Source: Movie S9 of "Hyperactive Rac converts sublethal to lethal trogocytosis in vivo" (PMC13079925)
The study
The authors express constitutively active Rac (RacG12V) in border cells, a small group of migratory follicle cells in the fly egg chamber, and examine how this affects the border cells and the germline. An egg chamber has 16 interconnected germline cells (15 nurse cells and one oocyte) surrounded by somatic follicle cells.

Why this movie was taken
It is the RacG12V counterpart of a control movie (Movie S8), made to follow the nuclear permeability barrier in live egg chambers. Genotype: slboGal4; UAS-RacG12V. Ubi-GFP.NLS is GFP carrying a nuclear localization sequence, which is held in nuclei while the barrier is intact. The flies also carry slbo4XPH-EGFP, a border cell membrane marker. Fluorescence is shown as inverted grayscale, so darker means more GFP. Single panel; each frame is a maximum z projection, 5 min apart; printed clock 0 to 145 min. Scale bar 20 µm.

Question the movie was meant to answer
Does the distribution of GFP between nuclei and cytoplasm change over time, and if so, in which cells and when?

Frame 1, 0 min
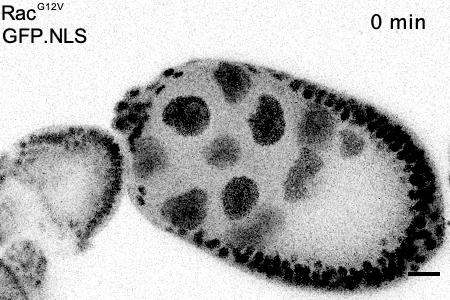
This egg chamber, at about stage 9 to 10, joins a germline syncytium to a somatic epithelium. Fifteen polyploid nurse cells make RNA, protein and organelles and pass them through ring canals to the posterior oocyte, while follicle cells enclose both. Normally the border cells leave the anterior epithelium and migrate between the nurse cells to the oocyte. Here slboGal4 drives active Rac in them, and Rac normally controls the actin protrusions they crawl with. The movie asks whether this disturbs the germline, which should not itself express the transgene.

GFP.NLS stays nuclear only while importins keep loading it in and the envelope limits leakage, so a failing barrier should pale a nucleus and darken its cytoplasm. At this point the barrier appears intact: the visible nurse cell nuclei are distinctly darker than the uniform cytoplasm around them, whose modest signal probably reflects newly made or leaked GFP. The fainter nuclei may simply lie deeper, so they are not evidence of rupture. The small round nucleus at the oocyte's anterior corner, probably the oocyte's own, also retains GFP above the pale, probably yolk-rich ooplasm. Follicle nuclei are densely labelled. A cell cluster remains at the anterior tip, probably including border cells that have not migrated, although the membrane marker shares the GFP channel.

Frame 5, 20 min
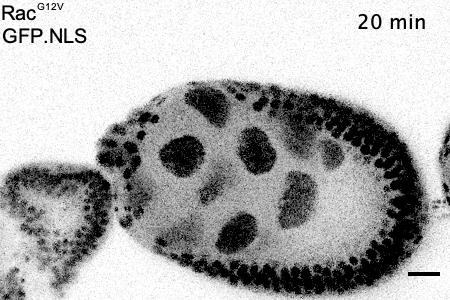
The nurse cells still appear to hold GFP.NLS behind a working barrier, with import keeping pace with any leakage. The large nuclei that stay well in view remain strongly loaded with sharp borders. The shared cytoplasm deepens only slightly, by about a tenth, and the ooplasm and the nuclei deepen with it. Leakage would make nuclei and cytoplasm change in opposite directions, so this is more likely a change in imaged depth or accumulating reporter. The oocyte's probable nucleus also keeps its signal, and follicle nuclei stay densely labelled.

The nurse cell nucleus on the anterior flank opposite the cell cluster fades steadily, and its outline blurs. Release of its GFP can't be excluded, since leaked protein would dilute through the large syncytial cytoplasm. However, the nucleus bordering the oocyte becomes fuller and sharper over the same minutes, while more of the follicle epithelium comes into view on one side and the younger egg chamber changes profile. The ovariole is therefore probably rolling, perhaps pulled by its muscle sheath, carrying some nuclei out of the imaged depth and others into it.

The cell cluster remains at the anterior tip, with no clear group advancing toward the oocyte.

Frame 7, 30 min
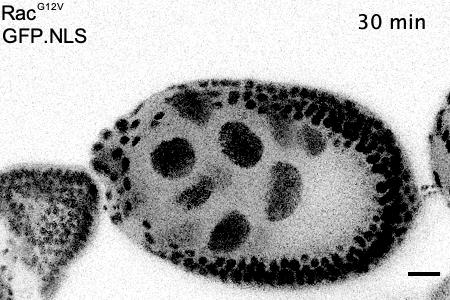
The nuclear barrier still appears to hold across the nurse cells. The best-placed nuclei stay strongly loaded with GFP.NLS and sharply edged, while the cytoplasm they share remains evenly pale, as does the ooplasm. The oocyte's probable nucleus also keeps its signal.

The nurse cell nuclei that change do so in opposite directions. The one in the middle of the nurse cell group becomes larger and darker over these ten minutes, whereas the one near the anterior dorsal-looking edge loses its crisp border as follicle nuclei slide across it, and the one beside the oocyte nucleus fades. A spreading permeability defect would not fill a nucleus, and import is unlikely to enlarge its profile this quickly. Continued rolling of the ovariole fits better, because the younger egg chamber now shows follicle nuclei where its pale interior was. The flank nucleus that faded earlier stays faint without any cytoplasmic rise, so rupture there remains unproven.

The anterior cell cluster still sends no recognisable group between the nurse cells.

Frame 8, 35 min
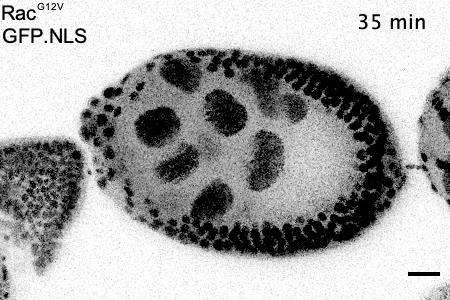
The nurse cell nuclei keep their GFP.NLS, and this interval strengthens the case that their earlier fading came from movement rather than leakage. The nucleus near the anterior edge, which had blurred, is again rounded, well loaded and clearly bordered within five minutes, and the central nucleus keeps filling out. A ruptured nucleus could in principle reseal and reimport its GFP, but the whole ovariole shifts by roughly 20 µm at the same time, neighbouring egg chambers included. The younger chamber now presents follicle nuclei across its face, and separate nuclei come into view at this chamber's posterior pole. The sheath muscle probably moved the string, though drift in culture could do the same.

The shared cytoplasm and the ooplasm show no clear rise in signal, and the oocyte's probable nucleus stays loaded. The flank nucleus that faded first has not recovered, so it remains the one unresolved case. The anterior cluster still sends no distinguishable group between the nurse cells.

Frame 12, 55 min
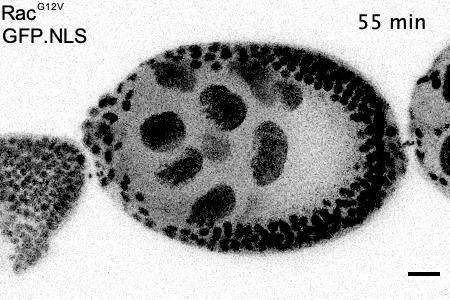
The nurse cells still hold GFP.NLS behind a working barrier, now almost an hour in. The well-placed nuclei stay strongly loaded. The cytoplasm between them has deepened by about a third since the start, but gradually, and the nucleus beside the oocyte and the oocyte's probable nucleus have deepened at least as much. Signal rising on both sides of the envelope is not what leakage would produce; reporter accumulation or a changed imaging depth fits better. The cytoplasm just behind the anterior cell cluster looks slightly darker than elsewhere, but it already did at 35 min, so I would not read it as new leakage.

Slow rolling probably continues. A faint nucleus deep among the nurse cells gradually gains a rounded outline, while the one near the anterior edge blurs again, with no matching cytoplasmic change. The older chamber also draws closer across the shortening stalk, and its large nuclei come into view, so movement involves the ovariole rather than one failing nucleus. The flank nucleus that faded first remains only a diffuse shadow, still unresolved.

The anterior cluster's nuclei shift among themselves, but no recognisable group enters between the nurse cells. Any effect of active Rac on germline nuclei is not yet visible here.

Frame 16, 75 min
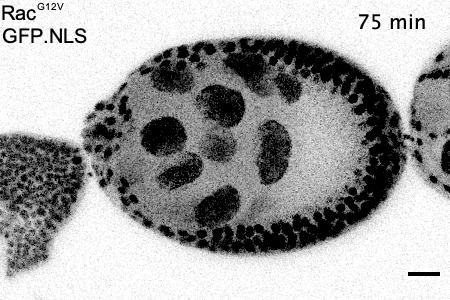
The nurse cells still keep GFP.NLS in their nuclei at 75 min, so this interval gives no clear sign that the barrier is failing. The well-placed nuclei stay darkly loaded with firm borders, and the cytoplasm and ooplasm do not rise overall. The oocyte's probable nucleus also holds its signal.

The faint central nucleus keeps growing in outline and darkening. It is probably moving into the imaged depth, since its neighbours are steady and the posterior follicle nuclei also change arrangement as the chamber slowly turns. Faster import in one nucleus alone is less likely.

A diffuse patch in the anterior nurse cell cytoplasm, just behind the cluster, becomes a little more distinct from about 65 min. It could be a deep nucleus or locally released GFP, but no nearby nucleus visibly empties to supply it. The flank nucleus that faded first stays unresolved, and the anterior cluster still sends no recognisable group between the nurse cells.

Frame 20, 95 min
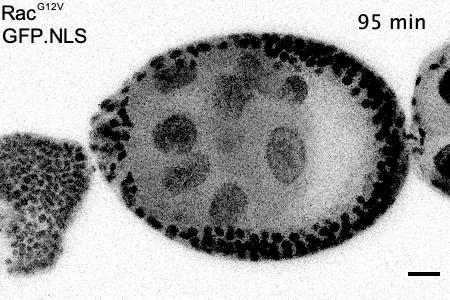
The germline now loses its nuclear permeability barrier, roughly from posterior to anterior. The nurse cell nucleus beside the oocyte pales first, clearly by 85 min, and rounds up from an indented profile. By 90 min its central and flank neighbours follow, and by 95 min so does the round nucleus nearest the anterior cluster, which was still dark five minutes earlier. GFP.NLS must be leaking faster than importins can return it, because the shared nurse cell cytoplasm darkens as the nuclei pale. Rolling or bleaching would not explain that, and follicle nuclei and the older chamber's nuclei stay dark.

Most outlines persist, so the envelopes are probably leaky rather than dismantled, with some GFP retained inside. The ordered spread suggests a signal passing between connected nurse cells, perhaps through ring canals, though staggered independent failure is possible.

As the first nucleus fails, the border between nurse cytoplasm and pale ooplasm blurs and shifts 10 µm or more toward the posterior, mostly between 80 and 90 min. Leaked GFP may be entering the anterior ooplasm, or the nurse cells may be bulging into it; no membrane marker here decides. The posterior ooplasm stays pale, and the oocyte's probable nucleus keeps much of its signal. The anterior cluster has not migrated, so failure does not begin beside it.

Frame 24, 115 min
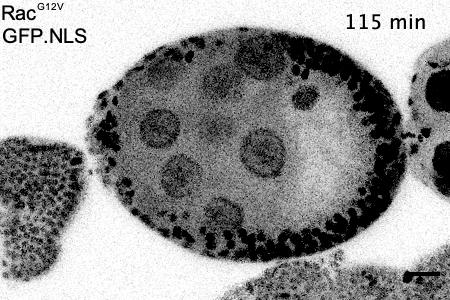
The nurse cells do not restore their nuclear barrier in the 20 minutes after its failure. Most nuclei stay only modestly darker than the shared cytoplasm, and the nucleus near the anterior cluster, the last to fail, pales to match its neighbours by about 105 min. A large nucleus that becomes clearer near the dorsal-looking edge is similarly pale, so the failure appears widespread. From about 110 min the nucleus beside the oocyte starts to gain signal again, with a thin dark rim and a mottled interior, and the anterior one shows a faint rim too. Remaining GFP may be held on peripheral chromatin or returned by weak import through a persisting envelope.

Nuclei also round up. The one beside the oocyte goes from a long, indented profile before failure to a nearly round one, but its profile area hardly changes. Relaxing cytoskeletal forces therefore fit better than swelling. The whole chamber also continues to broaden.

The ooplasm darkens modestly and its pale zone contracts, but mainly along its follicle cell side rather than as a front from the nurse cells. Leaked GFP may be diffusing in, though overlying follicle cells could add signal as the chamber turns. The oocyte's probable nucleus stays dark and compact, as do follicle nuclei and the older chamber's nurse nuclei, so failure remains selective. The anterior cluster flattens without visibly invading.

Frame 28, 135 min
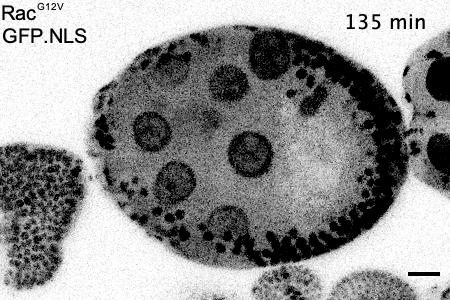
The nurse cell nuclei regain some GFP.NLS contrast but do not return to their loaded state, so the barrier remains compromised 40 min after failure. They recover in two patterns. In the nucleus beside the oocyte the thin rim becomes a broad dark band around a mottled interior, and the nucleus near the anterior cluster strengthens its rim too. Two nuclei on the dorsal-looking side instead darken across their whole profile. Residual importin-driven import through a leaky envelope could explain the even filling, although these nuclei may also be moving into the imaged depth. The rims could be leftover GFP on chromatin condensing beneath the envelope. The persistently dark cytoplasm argues against full resealing, and the closed rims against envelope breakdown.

The oocyte's probable nucleus stays darker than the ooplasm but changes from round to elongated and patchy. It may be collapsing or pressed by neighbours, although follicle nuclei also shift around it as the chamber turns, so a changed view is possible. The ooplasm is greyer than before but still clearly paler than the nurse cytoplasm, at roughly two thirds of its signal, so the germline has not become one evenly mixed pool. Follicle nuclei and the older chamber's nuclei stay loaded, and no border cell group invades.

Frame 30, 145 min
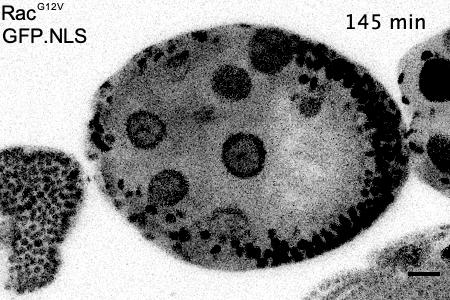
The nurse cell barrier stays compromised to the end of the movie, about 50 min after failure. GFP.NLS contrast concentrates at the edges of some nuclei: the one beside the oocyte keeps a thick, dark rim, the one near the anterior cluster keeps its rim with a dark internal patch, and the partly hidden ventral-looking one shows an arc. The two dorsal-looking nuclei are dark throughout, and the deep central one has become a small dark fleck, either condensing or leaving the imaged depth. Because the shared cytoplasm stays dark, the rims look more like GFP held on peripheral chromatin or at the envelope than restored bulk import, though even filling in the others leaves room for some import.

The oocyte's probable nucleus is round again but paler, so its elongated shape was probably overlap with a follicle nucleus rather than collapse. It may now be leaking or leaving the imaged depth.

Follicle nuclei remain loaded, and no border cell group invades. In normal development nurse nuclei become permeable between stages 10 and 11, around the time of dumping (PMC8228772). Here failure looks early, with no visible dumping. The companion control chamber keeps its nuclei loaded for the same 145 min, which is consistent with an effect of RacG12V, but it is one chamber against one.

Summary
Importins load GFP.NLS into nuclei and an intact envelope keeps it there, so the reporter shows the balance between import and leakage. The fifteen nurse cells share cytoplasm with the oocyte through ring canals, and follicle cells enclose them. Active Rac is expressed in the border cells, which stay near the anterior end, with no recognisable group migrating.

From 0 to about 80 min, the well-placed nurse nuclei stay loaded. Nuclei and cytoplasm both deepen gradually at first, as they also do in the companion control, so this is not leakage. Other nuclei fade or fill in opposite directions as the ovariole rolls, which is probably movement through the imaged depth. Between 85 and 95 min the nurse nuclei pale, first beside the oocyte and last near the anterior cluster, while their cytoplasm darkens. The nurse–oocyte border blurs and shifts posteriorly by 10 µm or more as this begins. By 115 min the ooplasm is darkening modestly and the nuclei are rounder. From about 110 min some nuclei regain partial contrast, several as rims with internal patches and two by filling evenly, but the cytoplasm stays dark to 145 min. The outlines persist, so the envelopes probably become leaky rather than disassemble. Follicle nuclei stay loaded.

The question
Yes. GFP shifts from nuclei to cytoplasm in the nurse cells, beginning at about 85 min and affecting the visible nuclei by 95 min. Comparing 75 with 115 min shows this best: the nuclei pale as the cytoplasm darkens, which rolling alone would not produce. The 145 min frame shows partial contrast without restoration. Follicle nuclei and the older chamber's visible nurse nuclei stay loaded, although they sit at the display maximum, so a small loss would be hidden. The oocyte's probable nucleus stays loaded through 115 min, but its later paling is ambiguous.

The movie answers where and when clearly for this chamber. In the control movie, nurse nuclei stay loaded for the same 145 min while the border cells migrate to the oocyte. That fits an effect of RacG12V, but one chamber of each cannot establish the cause or how often this happens.

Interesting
1. Nurse nuclei fail in a posterior-to-anterior order within about ten minutes, away from the border cells. A signal such as calcium may pass through ring canals, or the nuclei may share a stress threshold. I am fairly sure of the order in the imaged nuclei, but not of the cause. Faster imaging with a calcium reporter, or with ring canals blocked, could test this.

2. The chamber broadens from about 131 µm at 35 min to 139 µm at 75 min and 156 µm at 145 min, at nearly constant length, so broadening starts before the leak. The nucleus beside the oocyte rounds up with little change in profile area, which argues against nuclear swelling. Cortical weakening, flattening or membrane rupture could link these changes. My confidence in a true volume change is low, because rolling changes the profile. Volume imaging with germline membrane and actin markers, plus an impermeant dye, would separate them.

3. Late rims may mark condensing chromatin. In a companion RacG12V movie, histone in some nurse nuclei gathers toward the periphery and then clumps. In typical mid-oogenesis death the lamina degrades quickly and chromatin condenses synchronously (PMC8228772), whereas here outlines last 50 min and nuclei differ. My confidence is moderate; GFP.NLS with histone and lamin markers in one chamber would test it.

4. The older chamber keeps its visible nurse nuclei loaded although it shares the genotype, so genotype alone does not set the timing. It may have passed a sensitive stage, or transgene level, mechanical stress or culture damage may differ. I am confident of the difference, not its reason. Measuring Rac activity and border cell position in many paired chambers, with controls, would test it.

